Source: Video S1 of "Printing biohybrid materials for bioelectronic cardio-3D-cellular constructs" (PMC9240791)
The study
The authors 3D bioprint hydrogels of decellularized extracellular matrix, with or without conductive multiwalled carbon nanotubes, containing cardiomyocytes derived from human pluripotent stem cells (REBL-PAT line). They test how the material and external electrical stimulation affect the cells.

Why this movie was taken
It is one of four videos covering gel with or without nanotubes, each with or without stimulation (2 h per day for 5 days, square wave, 2 V to −2 V, 1 Hz). This one should be plain bovine bone matrix (bECM), no nanotubes, no stimulation. It is a single greyscale panel; no fluorescent marker is described for these videos. Such videos were analysed with MYOCYTER, which turns pixel-intensity changes between frames into a contractility trace. Frame interval, duration and scale are not stated. The pointer-like mark in the first frame is not part of the sample.

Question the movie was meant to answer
Do the cells in this construct show any contractile movement, and if so, where, how often and how regularly?

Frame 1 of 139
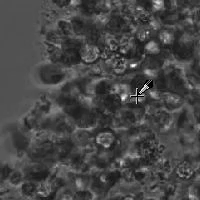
Human stem-cell-derived cardiomyocytes sit in a printed gel of decellularized bone matrix, which supplies adhesion sites and a soft load but no nanotubes to add conductivity. In other work, such immature cardiomyocytes often beat without a pacemaker: their membrane drifts to threshold, calcium enters and triggers more release from the sarcoplasmic reticulum, and myosin pulls on actin until calcium is pumped away. Gap junctions can pass the action potential between touching cells, so a well-coupled cluster twitches as one, while isolated cells keep their own rhythm or stay silent. With no stimulation either, this construct tests whether the cells beat on their own, and whether neighbours share a rhythm.

Here the cells and matrix form a crowded, ragged-edged mass beside open medium or cell-free gel. Many bodies are rounded, and none shows the elongated, striated form of a mature cardiomyocyte, though this resolution would hide sarcomeres. Coarsely granular bodies may be dying cells or debris, while a few strand-like links between bodies could be stretched cells or matrix able to transmit pull. Without a label, cardiomyocytes cannot be told from other cells, and one still cannot show whether any are contracting; a beat should appear as a repeated local shortening and recoil.

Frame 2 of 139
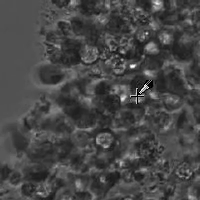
The whole construct is displaced in one step toward the lower part of the free edge, so no cell is yet seen contracting. The inner rounded bodies, the refractile spot, the strand and the sharp cells at the upper margin all move the same way, by about 4% of a cell width. The large blurred body at the free edge follows too, by about 60% as much, and part of that shortfall could be detail held over by compression in a faint region.

A beating cluster should shorten toward itself, so that cells on opposite sides of it converge. Here neighbours keep their spacing and travel in parallel, as if the gel were carried bodily. A shaken stage or dish, or flow in the medium, would do this. Myosin force from outside the field could also drag everything one way, but nothing here identifies it. One step cannot show whether the movement returns.

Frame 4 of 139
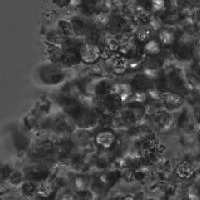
The whole construct moves back the way it came, completing one out-and-back movement without any visible local shortening. The cells stay near their displaced position through frame 3, then the spot, its strand, the rounded bodies and the sharper marginal cells all shift away from the free edge in one step of about 6% of a cell width. The large marginal body again goes the same way, over a smaller distance.

The return makes one-way gel relaxation a poor explanation. It would suit elastic recoil after a contraction, with calcium cleared and myosin releasing actin, but only if some group of cells had first drawn together, and none has. Distant parts of the construct move in the same frame, without a delay that would suggest tension spreading from a source. Movement of the gel as a whole, as in vibration, therefore fits better than a cardiomyocyte beat.

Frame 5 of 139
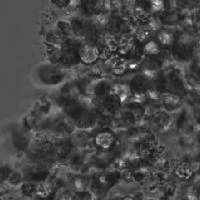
The whole construct is displaced toward the lower free edge again, so the movement repeats, but it is still shared by all the cells and does not look like a local contraction. The rounded bodies, the spot, the granular cluster and cells far from them on both sides travel together by about 5–6% of a cell width, and the large marginal body follows with a reduced shift.

Cells deep in the construct and those at the upper margin keep their distances, so no zone of tissue is clearly squeezed between them. The spot and the body above it also keep their spacing along the strand, which shows no sign of being pulled taut. These cells are being carried passively. An action potential raising calcium in a few cardiomyocytes would be expected to move nearby cells most and distant ones least, and that pattern is missing. Repetition alone does not identify myosin, since a vibrating soft gel repeats too.

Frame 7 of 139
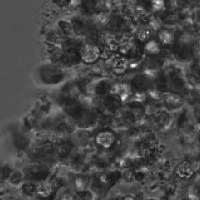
The whole construct swings back away from the free edge, completing a second cycle with the same direction and a similar size, about 5% of a cell width. The rounded bodies, the spot with its strand, the granular cluster and the bright rounded cell well below them all move together, and the large marginal body makes a smaller shift. The preceding hold is a repeated image, so it cannot be read as sustained cross-bridge tension.

Each cycle takes about three frames. In single human stem-cell-derived cardiomyocytes, contraction lasts roughly 0.16–0.45 s and relaxation 0.2–0.6 s [PMC3984432]. At ordinary video rates three frames would be about a tenth of a second, much too short for both. Unless the movie is sampled slowly, this favours vibration of the gel over calcium-driven contraction. The even spread of the movement points the same way.

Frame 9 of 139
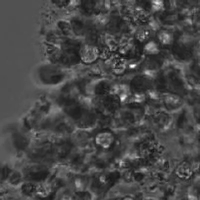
The whole construct is displaced toward the lower free edge for a third time, and again the cells are carried together. The spot with its strand, the rounded bodies, the bright cell below and the granular cell nearer the margin all shift by about 4–5% of a cell width in one step. The large marginal body moves in the same direction by a smaller amount.

Because the granular cell near the margin moves as far as deeper cells, force does not appear to come from a cluster at one depth. The smaller shift is confined to the dark, blurred bodies of the middle margin, where it is hardest to judge. It may include some real gel strain, but it does not mark an anchored edge or a group of shortening cardiomyocytes.

Successive pulls start three and then four frames apart. A repeated image in the second gap shows that time is unevenly sampled, so variable pacemaker depolarization need not be invoked.

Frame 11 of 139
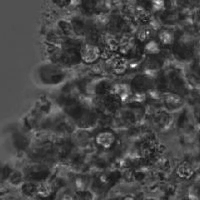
The whole construct swings outward again, completing a third cycle, with no cell group seen shortening or lengthening against its neighbours. The spot with its strand, the granular cluster, the bright cell below and the cells around them move together away from the free edge by about 5–6% of a cell width, and the large marginal body follows in part.

The swing takes a single step, with none of the slower relaxation expected as a cardiomyocyte's calcium is pumped away. The displaced phases last one or two frames each, but repeated images lengthen some of them, so they reveal no fixed contraction and no pacemaker pause. The small body beside the bright dot changes texture as it moves. With the rest of the field moving as a sheet, this is more likely image refresh than a cell tilting through the focal plane.

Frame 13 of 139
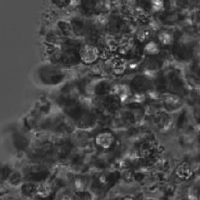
The whole construct is displaced toward the lower free edge for a fourth time, so a recurring rhythm is well supported, though not a cardiac one. The spot, the granular cell and the deeper rounded bodies move together, with the large marginal body following in part. Most of the shift, about 4% of a cell width, comes in the first step, and a smaller, mostly sideways adjustment follows. That is not the gradual rise expected of tension building as calcium recruits myosin.

The pulls begin three, four and three frames apart, as a steady period a little over three frames would give. A pacemaker could be that regular, but so could a vibrating gel, stage or dish, and every part of the field still moves in step. With so few samples per cycle the true frequency could also be higher. The cluster's altered texture coincides with image sharpening, so it adds no evidence of contraction.

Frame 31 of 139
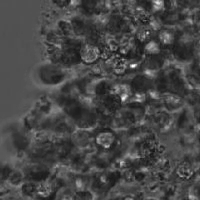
The whole construct keeps swinging at the same steady rhythm through this interval, and ends in its outward position. It moves away from the free edge at frames 14–15, 18, 21, 24, 27–28 and 31, returning between each. The refractile spot, the granular cell, the deeper rounded bodies and the bright cell below always move together, and the large marginal body follows with a smaller swing. The excursions become somewhat smaller, shrinking from about 4% to 2–3% of a cell width from rest.

A spacing of three to four frames, kept for so many cycles, is more regular than sporadic firing of immature, poorly coupled cardiomyocytes would suggest. A well-coupled pacemaker could be regular, but it should produce a local centre toward which cells shorten. None appears, so the cells still look like passengers in a vibrating gel. They keep their neighbours and spacing, which shows that the matrix stays cohesive and is not visibly remodelled on this timescale.

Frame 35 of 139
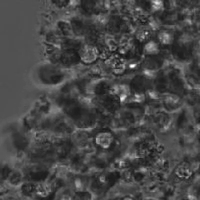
The whole construct drops back toward the free edge in one step after frame 31, by about 4% of a cell width, and then stays there to frame 35. All the cells share the drop, including the large marginal body to a lesser extent. Afterwards they drift slightly further the same way. At the spacing seen so far, another outward excursion was due at about frame 34 or 35, so one cycle is missing or too small to see.

Sustained cross-bridge force in a contracted cell group could hold tissue displaced, but it should also keep those cells drawn together, and spacing in the field has not changed. A pacemaker that skipped a beat would leave tissue at rest, yet the excursions themselves show no contracting source. A vibration whose strength varies, or an excursion that fell between samples, explains the gap without assigning tension or diastole to the cells.

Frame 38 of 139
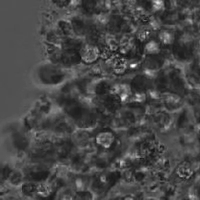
The whole construct springs away from the free edge again at frame 38, ending a pause of about six frames. The spot with its strand, the granular cell, the deeper rounded bodies and the bright cell below shift together by about 3% of a cell width in one step. The large marginal body follows part of the way, and spacing within the group is preserved.

This excursion comes seven frames after the one at 31, which is close to two of the earlier three-to-four-frame cycles. The same rhythm seems to have continued with one cycle skipped, not stopped and restarted at a new phase. A pacemaker with one dropped or blocked beat could do that, and so could a steady vibration whose movement was briefly weak. Because every cell still moves in the same direction at the same instant, the step cannot be read as the start of a twitch or as relaxation after a long contraction.

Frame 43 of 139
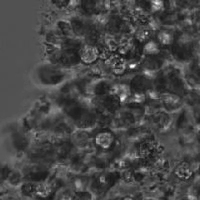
The whole construct completes another brief cycle and then moves inward again, so the fast rhythm continues after the skipped cycle. The cells return toward the lower free edge by frame 39 and stay through 40. They spring away for one frame at 41, are back by 42 and go slightly further inward at 43. Each large step is about 3–5% of a cell width. The spot, strand and rounded bodies move with the rest of the field, and the large marginal body makes the same movements at reduced size.

The outward positions at 38 and 41 are three frames apart, as before. They are brief departures from the position the construct usually occupies, so that position is best taken as mechanical rest. This does not make the departures twitches: no cells draw together during them, and the out and back steps are equally abrupt, unlike a contraction followed by slower relaxation. Vibration remains the better explanation.

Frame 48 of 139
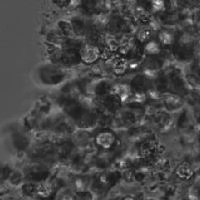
The whole construct makes two more brief excursions away from the free edge, at 45 and 48, keeping the same rhythm. The spot with its strand, the bright-dot body and the rounded bodies are near or slightly inward of rest at 44. They spring out at 45, are back at 46, move partway out at 47 and farther at 48, by about 2–3% of a cell width from rest. The bright cell below and the large marginal body move in the same sense.

The outward positions at 38, 41, 45 and 48 are three, four and three frames apart. With the earlier cycles they fit one period of about 3.4 frames. The partial position at 47 is most simply that oscillation caught midway, so it need not show tension building as calcium activates myosin. So regular a movement, shared by cells too widely spaced to be one visible cluster, fits an outside vibration better than spontaneous beating.

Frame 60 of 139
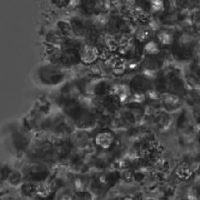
The shared movement of the construct becomes weaker and less regular in this interval. The cells are back from the previous excursion by frame 50 and stay near rest through 55, with small sideways shifts. They move slightly outward at 56, swing inward and down at 57, outward again at 59, and inward by 60. The excursion at 59 is the clearest, nearly 2% of a cell width from rest. As before, the spot, the rounded bodies, the granular cluster and the bright cell below move together, and the large marginal body moves less.

If cardiomyocytes had driven this, the decline could mean fewer cells being recruited or weaker calcium release. Since all the cells still move in parallel without shortening, a fading or changing vibration is simpler. The neighbours return to the same order and spacing, so the repeated shaking has left no visible creep in the gel.

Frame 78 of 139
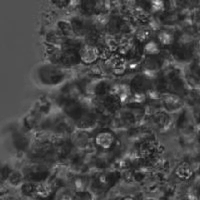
The construct still moves as one body at times, although the earlier regular rhythm is no longer clear. The cells shift by almost 3% of a cell width at frame 66 and return at 67. They move out again over 71–73, drop toward the lower side at 74 by about 2%, and are near their usual position at 78. The spot with its strand, the bright-dot body and the bright cell below all take part, and the large marginal body moves in the same frames to a smaller extent.

The directions now vary, with 66 and 74 leaving the line along which the early swings ran. A fixed group of contracting cardiomyocytes, pulling on the same attachments, should deform the matrix along much the same path each time. Wandering direction with preserved cell spacing fits a disturbance of the whole gel or dish. No local twitch stands out from it, so these cells give no sign of firing here.

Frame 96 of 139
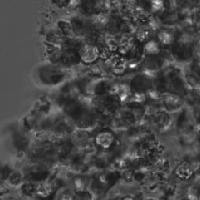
The construct is at its quietest so far. The refractile spot, its strand and the deeper rounded bodies stay within about 1–1.5% of a cell width of their usual position, with small shared shifts at frames 80 and 92 and none as large as the early swings. The large marginal body also stays put. With the shared shaking reduced, a local twitch should be easier to see, and none recurs: no pair of neighbouring cells repeatedly draws together and separates.

The cardiomyocytes may be electrically silent, contracting too weakly to deform the gel, or too few or poorly coupled to act together. In other work immature cells need enough sarcomeres and enough contact with neighbours to move their surroundings, and many of these bodies are rounded and separate. The bright-dot body changes texture by frame 96 without displacement, which is probably compression.

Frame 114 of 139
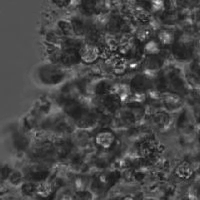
The construct makes one clear shared excursion at frame 100, then is nearly still again until a smaller one at 114. At 100 all the cells move outward by about 2% of a cell width for a single frame and are back by 101. From 102 to 109 they stay close to rest, and they shift slightly at 110. At 114 the spot, the granular cluster, the bright-dot body and the bright cell below move together again, by a little under 2% of a cell width.

Isolated events after a quiet stretch are what sporadic cardiomyocyte firing would look like in time. In space they are not: the cells move in parallel over the whole construct, and no group shortens or pulls its neighbours inward. A one-frame bump of the gel or stage explains both. Any real twitch under these movements would have to displace its neighbours by less than roughly 1.5% of a cell width.

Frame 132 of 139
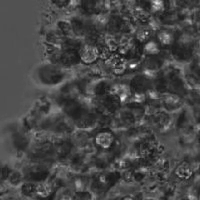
The construct is already back near its usual position by frame 115, so the outward shift at 114 lasted one frame. All the cells then move outward again for one frame at 117, by about 2% of a cell width, and return at 118. They rest almost unmoved from 119 to 122. Small shared jolts in differing directions follow at 123, 128 and 131, and the cells are close to rest at 132. The spot, bright-dot body, granular cell and bright cell below keep their spacing throughout.

These movements last one frame out and one frame back, so there is no slow gel relaxation to explain and no prolonged contraction. Their changing direction and field-wide extent again argue against a fixed source of myosin force. Electrically, the cells may be silent or firing without effective shortening, since nothing here reports voltage or calcium. The cluster's texture changes separately and is no evidence of a beat.

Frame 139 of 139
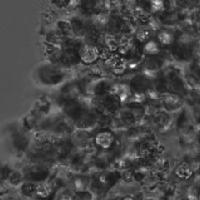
The construct makes two last shared movements without any visible contraction. All the cells shift inward by over 2% of a cell width at 133–134, where one frame is a repeat, and settle near rest by 136–137. They spring outward by almost 3% at 138 and are back at 139. The movement at 138 is as large as many of the swings around frames 38–48 and well above flicker. The large marginal body makes it too, at reduced size, and spacing between neighbours is kept.

Overall, the construct is repeatedly displaced as one piece, regularly at first and irregularly later, and always returns without lasting creep. No cell group shortens against its surroundings, so vibration or another disturbance of the whole gel is my preferred reading. Contraction too weak to see is not excluded. This movie therefore gives no cardiac beat rate, and its rhythm should not be taken for one.

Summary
The printed bone-matrix gel holds crowded, mostly rounded cells that are repeatedly displaced together and return, without any visible local shortening. All textured parts of the construct move in the same direction and in the same frame, by up to about 6% of a cell width per step. Cells right of the margin and sharp cells at the upper margin move almost equally. The dark, blurred bodies of the middle margin move about 60% as far, and compression may account for part of that. From frame 1 to 48 the outward excursions keep a period of about 3.4 frames, with one cycle missing near 34–35. They then weaken and wander in direction: clear ones remain near 59, 66, 71–73, 100, 117 and 138, and frames 81–99 are the quietest. Once the shared shift is set aside, no cell group repeatedly draws together and separates. Neighbours keep their places to frame 139 with no visible creep, so the matrix stays cohesive. Vibration or another disturbance of the whole gel is the best reading. Calcium, voltage and force are not measured.

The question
The movie shows movement, but no convincing contraction. The movement is shared by the whole field, takes one frame out and one back, and has no slower relaxation, so its rhythm is not a beat rate. The companion movies support this. In two of them, cells deform their surroundings locally in repeated events about ten frames long, with a fast onset and slower return in one. A third shows slower local movements and, on top of them, a whole-field jitter at nearly the same frequency per frame as here (0.28–0.29 cycles per frame), which points to the recording setup. The authors describe contractions in this condition as absent or very sporadic, which agrees. Local twitches that move neighbours by less than roughly 1.5% of a cell width, or only at the blurred margin, could be missed. Frame interval is unstated.

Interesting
1. Frame-difference analysis can turn this shared shaking into a regular trace. MYOCYTER's authors note that its signal also responds to vibrations of the setup [PMC6805901]. I am fairly sure the movement is shared, less sure of its source. Recording a cell-free gel, or a fixed mark on the dish, and subtracting the shared shift would test it.

2. No local beating is visible although cardiomyocytes were printed. They may be silent, too immature, too sparse or too poorly coupled to deform the gel. Confidence in any one cause is low. Calcium or voltage imaging during pacing would separate cells that do not fire from cells that fire without shortening.

3. Most visible bodies stay rounded, and some are coarsely granular, suggesting poor spreading, immaturity or death. I am fairly sure of the shapes, unsure of the cause. Viability dyes, troponin T and α-actinin staining, and connexin 43 labelling would show which cells are living, sarcomeric and possibly coupled.

